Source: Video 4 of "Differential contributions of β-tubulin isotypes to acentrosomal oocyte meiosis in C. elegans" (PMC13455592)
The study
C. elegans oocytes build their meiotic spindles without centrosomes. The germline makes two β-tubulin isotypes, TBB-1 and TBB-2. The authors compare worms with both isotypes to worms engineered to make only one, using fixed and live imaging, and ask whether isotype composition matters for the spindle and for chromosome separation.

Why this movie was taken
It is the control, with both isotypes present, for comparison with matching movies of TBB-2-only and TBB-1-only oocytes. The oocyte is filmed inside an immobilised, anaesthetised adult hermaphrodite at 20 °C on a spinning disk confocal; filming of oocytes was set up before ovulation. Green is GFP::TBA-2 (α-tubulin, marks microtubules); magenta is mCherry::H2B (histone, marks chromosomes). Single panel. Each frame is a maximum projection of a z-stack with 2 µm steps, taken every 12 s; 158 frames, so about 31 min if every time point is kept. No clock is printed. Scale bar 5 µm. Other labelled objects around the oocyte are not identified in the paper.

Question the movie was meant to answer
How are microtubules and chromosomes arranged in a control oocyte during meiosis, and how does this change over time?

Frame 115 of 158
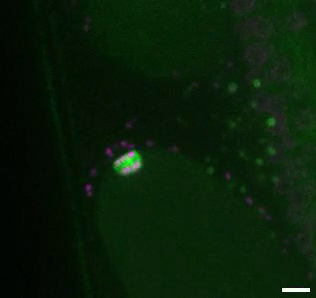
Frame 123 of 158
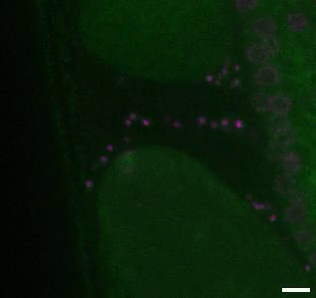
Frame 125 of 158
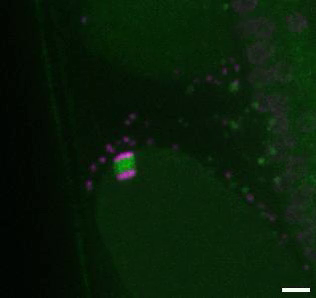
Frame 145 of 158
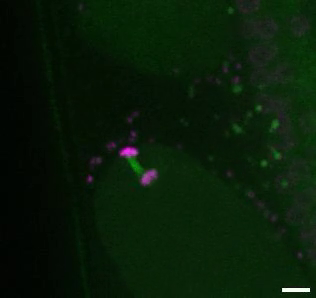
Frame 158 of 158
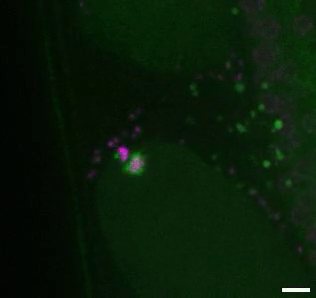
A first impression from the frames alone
Separated homolog sets rapidly move back together as the anaphase I bridge bows and disappears. Seen: the sets are almost 6 µm apart at frame 145. By frame 149 the bridge is thinner, bowed and joined to one end of the inner set, with the sets about 5 µm apart. By frame 153 the bridge is gone and the sets are only about 2-3 µm apart, while nearby sperm stay put. Established: microtubules between the sets are thought to push homologs apart in this oocyte. Inference: the bridge may be a compressed strut that buckles before failing, with the retained set springing back. Polar body closure, cortical contraction or tilt in depth could produce the same approach.

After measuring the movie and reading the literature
Separated chromosomes draw together during polar body formation
In three of three filmed worm eggs, once the chromosome sets are fully apart the rod of microtubules between them bends, thins or breaks and the sets appear to move closer again within about two minutes, around the time the authors mark as polar body extrusion.

The cause of this movement cannot be tested here: there is no membrane or myosin marker, no 3D stack and no perturbation. What follows separates what is seen from what is inferred.

Seen. In this control oocyte the two homolog sets reach 5.8 µm apart at frames 145-146. The bridge narrows and bends, and separation falls from 5.3 µm (149) to 1.9 µm (151), settling near 3 µm. The same happens in the TBB-2-only oocyte (4.9 to 1.8 µm, then about 3.5) and the TBB-1-only oocyte (5.8 to 2.4 µm), so 3 of 3, one per genotype. After drift correction the outer set is displaced 3.1-3.6 µm first and mostly returns; the inner set makes most of the net movement, 2.8-3.8 µm. In the main movie the bridge does not vanish but ends as a small bright spot beside the outer set.

Caution. Distances are 2D projections. The inner set dims by about half in the TBB-2-only oocyte and by about 40% in the TBB-1-only oocyte, so part of their apparent approach may be tilt; no comparable dimming is seen in the main movie.

The strut idea is partly supported. Bowing before the fall is clear in the main movie, and bridge failure before the fall is clear in the TBB-1-only oocyte. But the full sequence of bow, failure and immediate recoil is found in 0 of 3. The TBB-1-only bridge thins while straight and shows a gap with the sets still 5.7 µm apart, and the fall follows about 24-48 s later. In the TBB-2-only oocyte bridge fading and approach go together.

Inferred, about 75%: polar body ring and cortex contraction move and bend the dissolving spindle. The source Methods say ring contraction bends the spindle after maximum separation and that meiosis I ends at polar body extrusion. The Fig. 7A 'End of MI' control image visibly matches frame 150. The distance plot and the model both stop at maximum separation, so the fall is pictured but not plotted.

Nearest other work: myosin-dependent bending of weakened anaphase spindles (PMC10775986) and a ring that passes one chromosome set and closes between the two (PMC7571700).

Conclusion: a real and repeated observation, best read as ordinary polar body formation, already attributed by the authors to ring contraction. Interest is low. What remains is the true 3D distance after the maximum, and the order of ring closure, bridge loss and approach.

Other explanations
1. Strut buckles, fails, retained set springs back: about 10% as main cause. For: in the main movie bowing comes before the fall (1 of 3 clear); in v6 bridge failure comes before the fall (1 of 3); net movement is mostly the inner set's (3 of 3). Against: no movie shows the full sequence of bow, failure, immediate recoil (0 of 3). In v6 the bridge is straight as it thins (offset 0.1-0.2 µm to frame 117), its weakest point falls from 54 to 13 by frame 119, yet separation is still 5.7 and 5.5 µm (119, 120) before 4.9, 3.3, 2.4 (121-123). In v5 the bridge is still visible and fading together with the approach (weakest point 41, 21, 14, 10; separation 4.3, 3.7, 3.4, 3.0; frames 115-118). In the main movie a bridge piece remains at 150, with separation already 3.6 µm. With 12 s frames a fast recoil could be missed.

2. Tilt in depth: about 13% as the main cause; a likely contributor in v5 and v6. In the main movie the inner set's red peak stays at 166-199 through the fall (frames 146-154), so no comparable dimming is seen there, but a projection over 2 µm steps cannot exclude tilt.

3. Drift or splicing: about 1%; the fall remains larger than measured drift, and drift cannot change the distance between two sets.

4. Failed segregation with rejoining: about 1%. The outer set stays distinct and the tubulin gain at 157-158 is at the inner set. The movies end too soon to prove the outcome.

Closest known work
Nearest: PMC13455592 (source; Methods and word-search passages opened). Same: same oocytes and event; bending after maximum separation ascribed to ring contraction. Left over: the later fall in distance and its order relative to bridge loss are not plotted.

PMC10775986 (passages opened): crosslinker-depleted spindles bend into a U or break in anaphase B; bending depends on myosin and appears to correlate with membrane invaginations. Differs: mutant bending earlier in anaphase.

PMC7571700 (passages opened): ring passes one set and constricts between the sets. Differs: no distance against time in the passages read.

PMC7328010 (passages opened): end of meiosis I set at lowest tubulin signal; maximum separation plotted; no re-approach in passages read.

PMC8225387 (passages opened): 1511 and 1306 microtubules in late anaphase against 7011 in early anaphase, consistent with a weakening bridge.

PMC10569601 (word search returned only references); PMC11222656 (passages opened): anaphase rate and polar body failure, no re-approach in passages read.

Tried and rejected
Drift and splicing: rejected. Complete disappearance of the bridge: rejected in the main movie, where a compact spot persists. Bow, failure, recoil as one sequence: found in 0 of 3, although parts occur singly. Control-only effect: rejected, 3 of 3, one oocyte each. My own earlier reading that tilt is minor: weakened, since the inner set dims in v5 and v6. The bridge's weakest-point measure is unusable once sets overlap (main 151-153, v5 119-121, v6 122-124). Summed green-minus-red is only rough, since overlap regions are subtracted. Fabritius 2011 (PMC3201802) could not be opened, and the anillin tube paper was not returned.

